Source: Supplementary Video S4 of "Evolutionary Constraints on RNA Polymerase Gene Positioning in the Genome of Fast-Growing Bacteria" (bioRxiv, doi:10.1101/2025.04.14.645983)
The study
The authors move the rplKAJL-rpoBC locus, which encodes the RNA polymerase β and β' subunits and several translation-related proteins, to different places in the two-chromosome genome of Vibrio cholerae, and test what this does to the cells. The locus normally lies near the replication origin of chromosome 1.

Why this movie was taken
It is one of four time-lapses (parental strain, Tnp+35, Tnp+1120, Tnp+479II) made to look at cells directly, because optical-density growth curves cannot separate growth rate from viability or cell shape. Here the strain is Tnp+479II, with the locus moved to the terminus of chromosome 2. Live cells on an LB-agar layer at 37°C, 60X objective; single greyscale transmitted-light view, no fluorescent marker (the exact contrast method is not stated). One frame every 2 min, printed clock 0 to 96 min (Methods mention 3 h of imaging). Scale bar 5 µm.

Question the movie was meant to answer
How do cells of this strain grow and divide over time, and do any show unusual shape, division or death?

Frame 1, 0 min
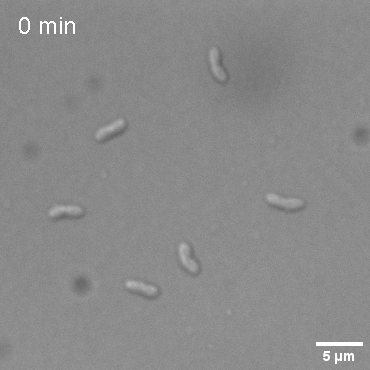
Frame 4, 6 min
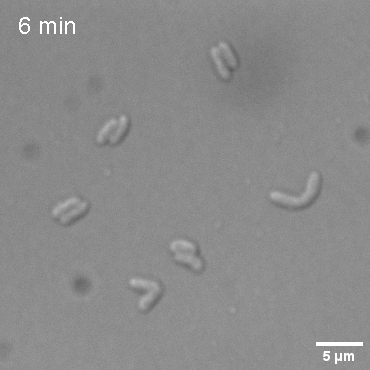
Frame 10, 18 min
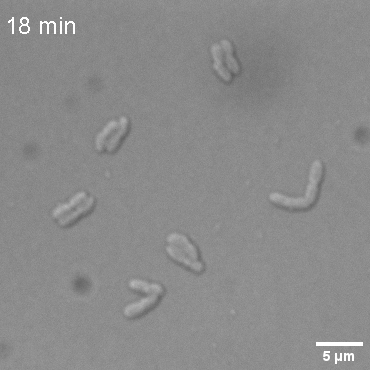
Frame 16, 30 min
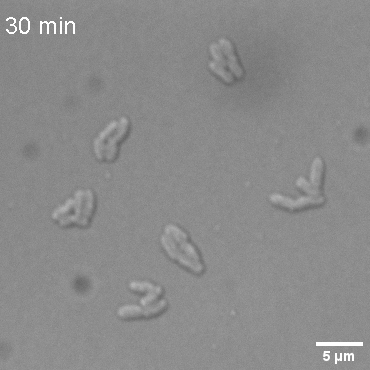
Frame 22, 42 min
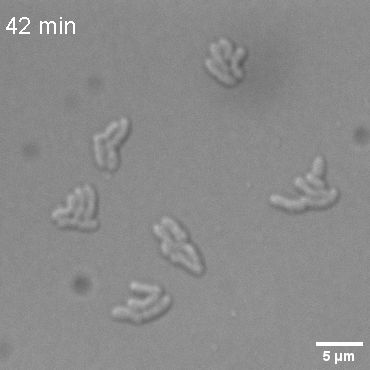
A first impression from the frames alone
Several founder poles stay almost fixed for about 90 min while colonies grow away from them. Frames: in four of six colonies one outer tip stays nearly where it was at 0 to 2 min, relative to fixed background spots, while the cell mass expands elsewhere. The left tip of the right-hand colony moves only slightly, and only near the end. The notes describe sliding and folding but not these fixed points. Established knowledge: asymmetric adhesion at old poles has been reported to shape microcolonies of other rod-shaped bacteria. Inference: an old pole adheres to the agar or glass and sets the direction of colony growth. Friction alone, with all new length relieved by folding elsewhere, could look similar.

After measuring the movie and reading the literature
One cell end stays pinned while colonies grow
In four of six small cholera-bacterium colonies, one end of the founding cell stayed within about 0.2 micrometres of the same place for some 80 to 95 minutes while other cell ends moved micrometres away, as if that end were stuck to the surface, although contact with the surface was not tested.

Not tested first: nothing in these movies tests contact with the surface, an adhesin, or static friction, and one field exists per strain.

A rod-shaped cell that grows on a surface should push both ends outward. In this movie of Vibrio cholerae with its RNA polymerase genes moved to the terminus of chromosome 2, four of six colonies differ: one end of the founder stays put and the rest is carried away.

The first reader judged this against dark background spots. Those do not move, whereas bright specks in the sample plane drift about 0.5-0.6 µm, so the spots are probably dust in the optics. Frames 1 and 2 also hide a gap in which all founders divided. With specks as reference and frame 2 as start, three poles end within 1.6 px, about 0.2 µm, of their start; a fourth holds to frame 43, then slips about 0.5 µm. Eleven of twelve other tips move 2.1 µm or more. Without registration, distances among the four poles change by at most 2.5 px to frame 41. Centroids move 14-22 px by frame 33 in three pinned colonies, about 4 px in the unpinned top one. The left colony holds a tip only to about frame 25, and another tip moves just 6.6 px, so holding is graded.

Simulated rods with drag but no attachment kept no founder pole within 0.5 µm in 260 runs. The model is crude and was not run with an anchor or static friction. Pole-localised holding is the best explanation (about 75%). The pinned poles are old if matched correctly across the gap, but so is the founder's other outer pole, so age alone is not enough. That the anchor directs growth is only correlation.

At the strict level it repeats in none of the three other movies. Looser holding occurs in three of five parental founders and one of two Tnp+35 colonies, often followed by release, and in one Tnp+1120 cluster without drift correction. Two of those parental founders first lengthen at both ends, which speaks for plain friction early on. Relocation of the genes is therefore not needed for holding; whether it tightens it is unknown.

The source paper uses the movies only to report normal division and slower growth; the supplement and viewed figures do not treat adhesion. Duvernoy and colleagues showed stronger old-pole adhesion, daughter repositioning and sudden release in E. coli and P. aeruginosa, and proposed it may be general. What is left as new is a V. cholerae case with single poles held over several divisions: a modest extension of known biology.

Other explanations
1. Friction without adhesion, with folding elsewhere: about 13%. Simple drag fails in the simulation (0 of 260 runs), but that model has straight rods and no static friction; a pole wedged under static friction could look the same and was not simulated. For it: both-ended growth of parental founders D and E.
2. Local trapping of a pole in a pit or thin spot of the agar layer: about 8%. Cannot be told from adhesion in transmitted light. Against: one pole in four separate colonies.
3. Drift, splicing or replaced cells: about 2%. Distances between pinned poles hold without registration to frame 41 and tips are followed at 0.94 or more; the frame 1-2 gap does not touch frames 2-49. A fixed-template identity test was not run.
4. Effect of moving the RNA polymerase genes: about 2% as the cause, since looser holding occurs in the parental strain (3 of 5 founders). Whether it makes holding tighter cannot be told from one field per strain.

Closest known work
Nearest, opened: PMC5856753 (Duvernoy et al. 2018). E. coli and P. aeruginosa microcolonies between glass and agarose or polyacrylamide: adhesion stronger at the old pole, adhesion foci, shifting cell centres, daughter repositioning, force drop with sudden pole displacement; polar adhesion suggested as general for rod-shaped Gram-negative bacteria. Same: one pole stays, daughters fold, sudden release. Different: V. cholerae; single poles held to about 0.2 µm for roughly 80-95 min over several divisions in 4 of 6 colonies; no force or adhesin test. What is left as new is the species and the length of holding, not the principle.
Not opened, abstracts only: PMC8282333 (MSHA pili in V. cholerae landing, described as evenly distributed); PMC7096442 (MSHA pilus retraction and attachment); PMC4208374 (E. coli microcolonies on agarose).

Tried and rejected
- Dark background spots as fiducials: rejected, fixed to the camera while in-plane specks drift.
- Frame 1 as time zero: rejected, unmarked gap and field jump. Automatic drift in a check missed this jump.
- First drift correction of S1 and S2 missed later stage jumps, so their tracks after about frame 27 in a check are void; redone with jumps at frame 29 in S1 and 31 and 36 in S2.
- S3 drift correction: 3 weak specks, too noisy, not used.
- First simulation stayed nearly symmetric; repeated with more folding and uneven drag.
- Late central centroid (after about frame 36) dropped: the mask may include the neighbour.
- Eight searches showed no paper on pinned poles in V. cholerae microcolonies; the search reaches only openly licensed titles and abstracts.

